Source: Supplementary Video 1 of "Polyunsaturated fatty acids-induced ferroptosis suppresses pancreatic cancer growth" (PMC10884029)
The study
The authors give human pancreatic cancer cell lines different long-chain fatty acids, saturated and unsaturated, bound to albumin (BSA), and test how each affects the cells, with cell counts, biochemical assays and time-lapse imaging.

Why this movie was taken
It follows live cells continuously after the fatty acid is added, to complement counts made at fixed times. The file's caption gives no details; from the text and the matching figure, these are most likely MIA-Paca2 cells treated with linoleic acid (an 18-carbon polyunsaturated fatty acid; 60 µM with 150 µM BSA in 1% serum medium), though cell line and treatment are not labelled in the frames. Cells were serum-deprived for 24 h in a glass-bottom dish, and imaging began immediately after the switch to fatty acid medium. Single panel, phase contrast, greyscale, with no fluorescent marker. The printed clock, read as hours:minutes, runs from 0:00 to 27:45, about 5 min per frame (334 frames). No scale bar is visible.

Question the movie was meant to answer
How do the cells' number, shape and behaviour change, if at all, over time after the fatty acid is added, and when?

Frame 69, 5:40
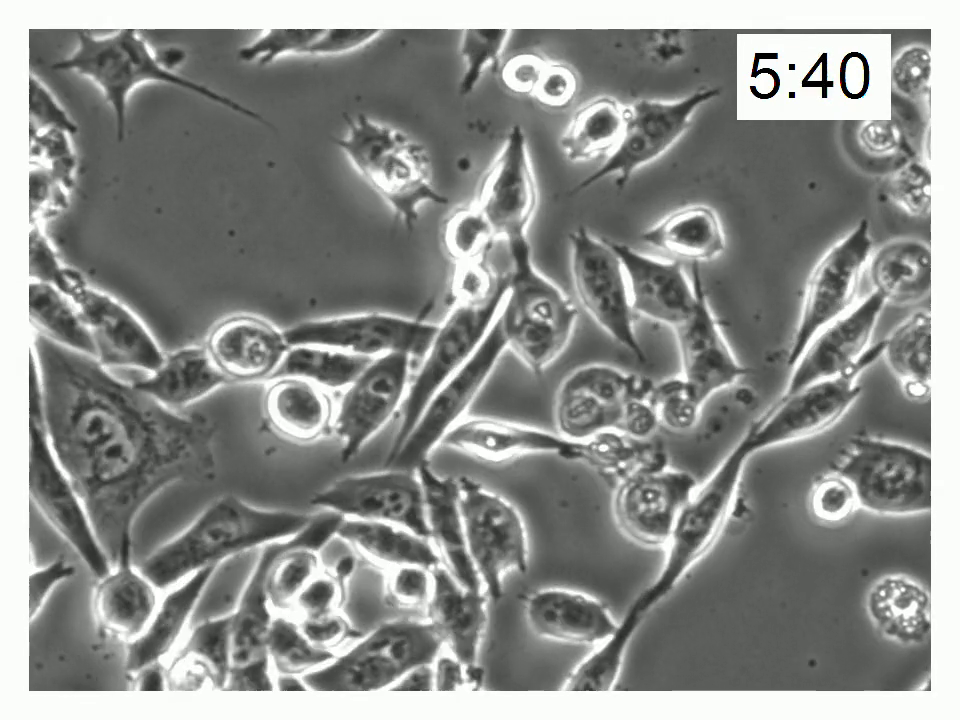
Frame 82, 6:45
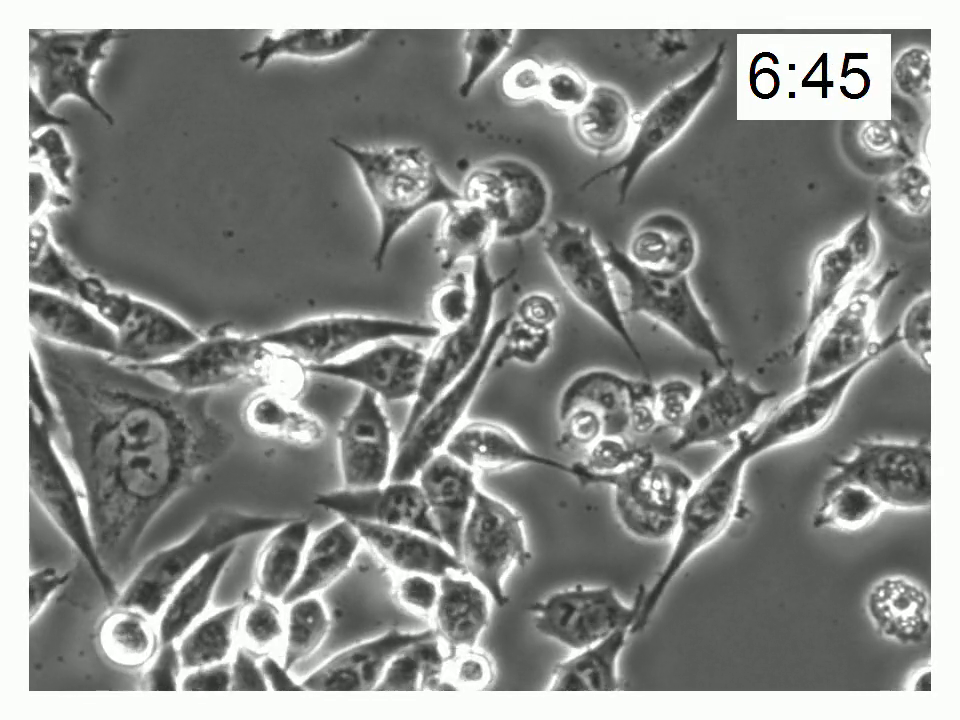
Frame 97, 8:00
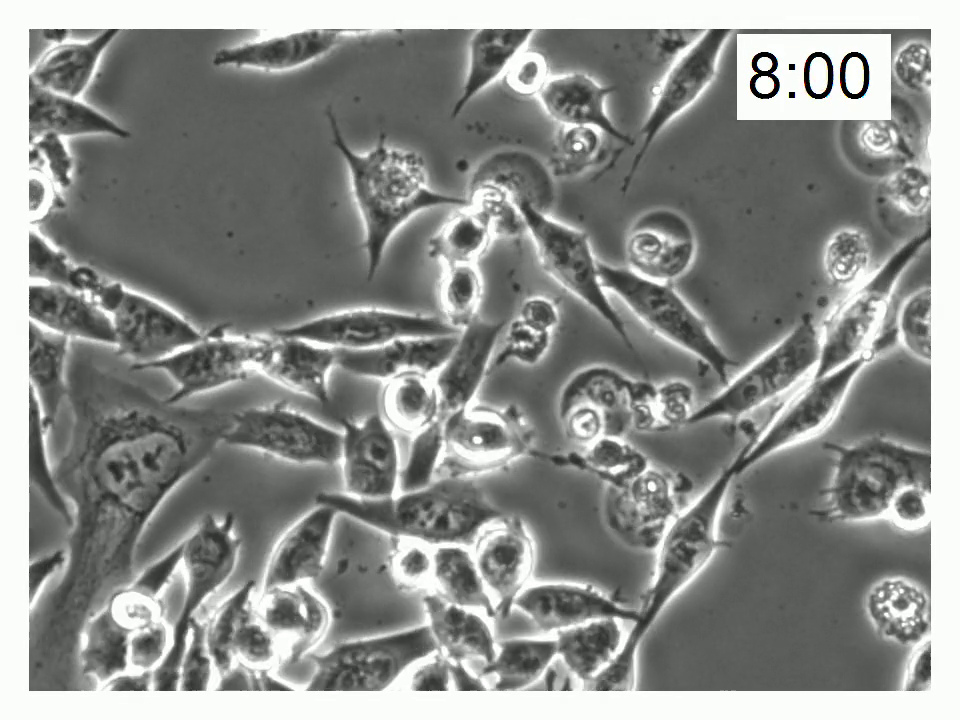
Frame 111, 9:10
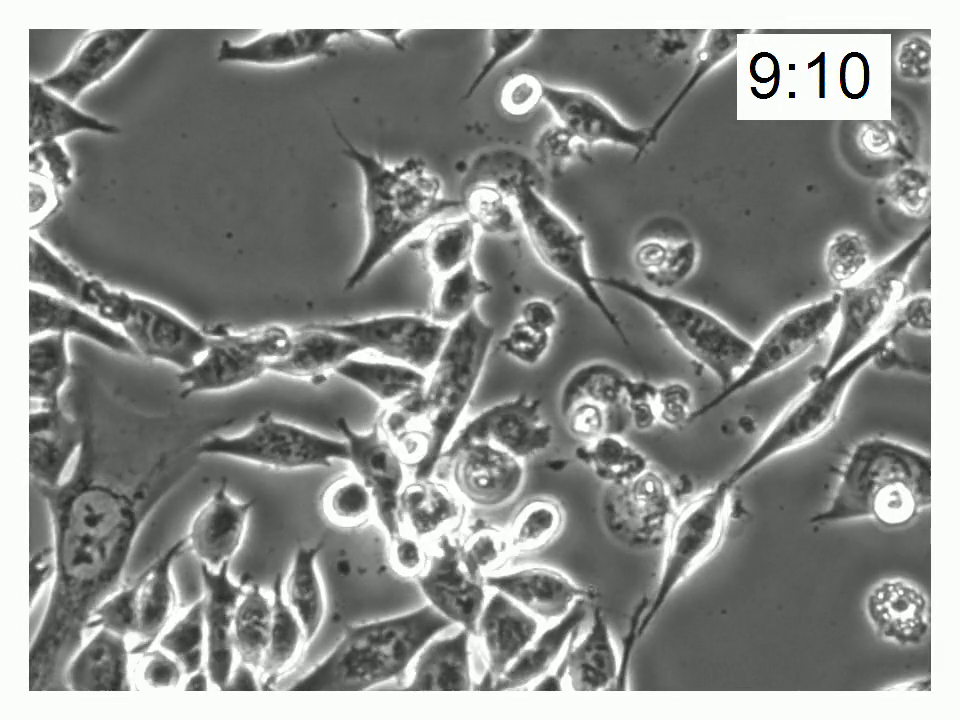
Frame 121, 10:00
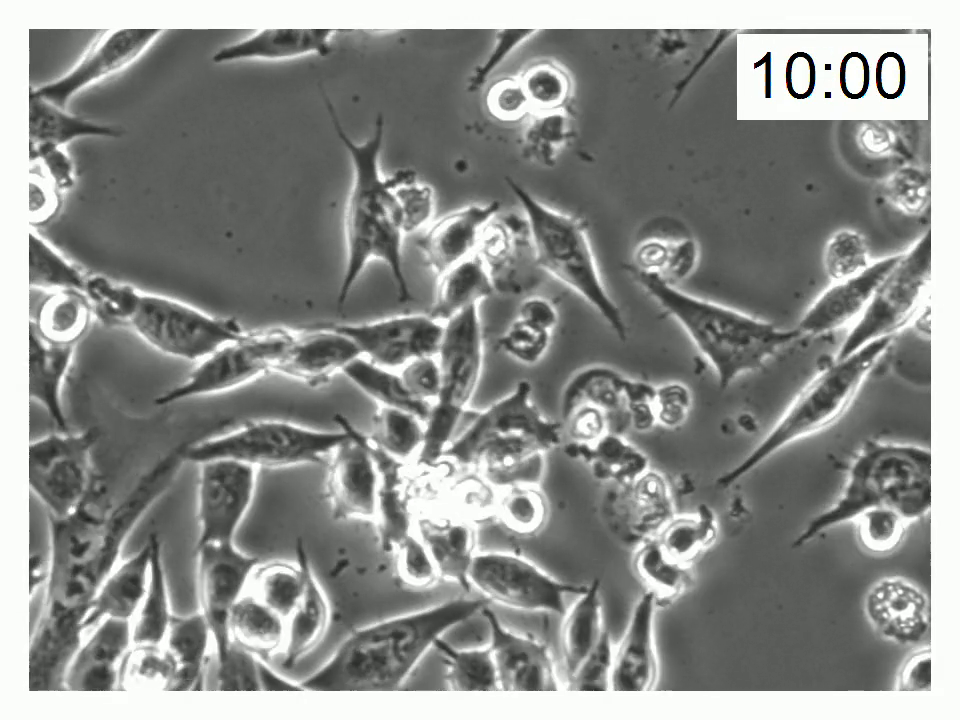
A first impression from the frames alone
Swelling-type death runs through neighbouring cells one after another, within about an hour per cluster. Seen in frames: touching or nearby cells balloon, lose their halo and collapse in turn. In the earlier scoring, 34 death pairs lay within about one cell length and 30 min of each other, against about 8 when times were shuffled among places. Known from other work: ferroptosis can travel between human cells as a reactive oxygen wave. Inference: a local signal may pass between these cells, but shared lineage, density or microenvironment could also synchronise them. A directional front has not been shown.

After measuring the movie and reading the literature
Fat-fed cancer cells die in neighbourhood bursts
In one movie of pancreatic cancer cells given linoleic acid, 37 of 52 scored deaths came within an hour of another death nearby, more than chance predicts, but what links the neighbours (a passed signal, kinship or shared surroundings) was not tested.

What the finding needs most could not be done: there is no control movie, no inhibitor, no peroxidation reporter and no full lineage. The cause is therefore untested. The clustering itself can be measured.

The legend confirms MIA-Paca2 cells given 60 µM linoleic acid. I scored 52 swelling deaths; 37 have another within 120 pixels and an hour, 15 do not. In the right cluster swelling starts at frame 64 and appears in touching cells at 65, 67, 68 and 68, then in three more at 72-75. Six lower cells die in frames 195-205 and six central cells in 258-270. The fourth named burst, upper-central, fails: four deaths spread over nearly two hours.

Pairs within 80 pixels and 30 minutes number 21, against 3.7 when times are freely shuffled and 9-12 when they are exchanged only inside 8 h or 4 h blocks (p 0.0002 and 0.006). No single cluster carries this. Near a fresh death the rate of further deaths is about eight times higher for half an hour and back to baseline after two hours, counting only cells that eventually die and without adjusting for region.

Several results go the other way. Merging adjacent deaths within one frame leaves 7 pairs against 4 (p 0.08). Only one of four clusters shows a clear order, and it was chosen afterwards. Scoring was not blind, and automated timing agreed for only 27 of 51 cells. Some cells touching the dead survive.

Kinship explains part: two right-cluster victims are daughters of one division, though the first five trace to at least four cells at the start. Older ancestry and local crowding remain open. The paper's separate assays show ferrostatin-1 rescue and raised lipid peroxidation, so local passage of peroxidation between primed neighbours is my leading reading, at about 50%, with shared history at about 30%.

The passages read say nothing spatial; Fig. 1C shows two adjoining cells ballooning together, unremarked. Spread of ferroptosis is already known: through membrane contacts, as long waves after erastin, and to unexposed fibroblasts. What remains new is one measured field of neighbourhood clustering after linoleic acid alone. Repeat dishes with BSA, ferrostatin-1 added after the first deaths, lineage marks and single-cell killing would decide the cause.

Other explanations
1. Shared history (clonal kinship, matched cell cycle or uptake), about 30%. FOR: cells 38/39 are daughters of one division seen at frames ~9-20 and die one frame apart; merging simultaneous neighbours weakens the statistic to p=0.08. AGAINST: at least four separate cells at frame 1 in the right cluster. Ancestry before frame 1 is invisible, and lineage was not traced for the other clusters (central group seen together only from about frame 206). Not excluded.
2. Local microenvironment (crowding, debris, depleted medium), about 13%. FOR: deaths concentrate in groups. AGAINST: block shuffles keep every position and still leave an excess at 30 min. Local density of living cells was not measured. Not excluded.
3. Mechanical pull or field-wide light damage, about 4%. Light acts on the whole field while bursts are local; pull by collapsing neighbours is untested.
4. Scoring artefact (fragments counted as cells, unblinded calls), about 3% as the whole explanation. FOR: one observer, weak automated agreement. AGAINST: separate cells are plain in raw frames.
Necroptosis in place of ferroptosis would not change the spatial finding; the paper reports both.

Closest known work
Nearest, passages opened: PMC11947162. Optogenetic loss of GPX4; peroxidation and ferroptosis spread to neighbours through close membranes, needing alpha-catenin and extracellular iron. Same: short-range neighbour deaths. Differs: untreated neighbours and direct proof there; here all cells get the fatty acid and nothing is proven.
PMC11639682 (passages opened): ferroptotic waves ~5.5 µm/min over >=5 mm after erastin. Differs: here bursts stop, and without a scale bar speed cannot be compared.
PMC8007748 (passages opened): peroxidation and death passed from ferroptotic to unexposed fibroblasts.
PMC13440254 (review, passages opened): localised or long-range spread depending on sensitisation; high PUFA suggested as permissive.
PMC8046803 (passages opened): alpha-eleostearic acid kills cancer cells by ferroptosis; movie of sudden deaths, conditioned medium toxic; no spatial clustering in the passages returned.
PMC6299096 (abstract opening only): sister fates similar under cisplatin, not due to proximity; supports the lineage rival.
Left as new: a measured neighbourhood clustering of deaths after linoleic acid alone in MIA-Paca2, in one field. Not found in 8 searches.

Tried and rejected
Automated freeze-time map as the census: rejected because living neighbours later push corpses and can create false synchrony.
One common travelling front: not supported; clear order in 1 of 4 clusters.
Field-wide wave: bursts are hours apart and some touching cells survive.
Slow regional trend as the whole explanation: block shuffles.
Sisters as the whole explanation of the right cluster: back-tracking by eye.
Left out of the census: bright debris, floating cells and unclear corpses (#2, #3, #7, #21, #27/28, #53, #55-58, #60, #61, #66-68).

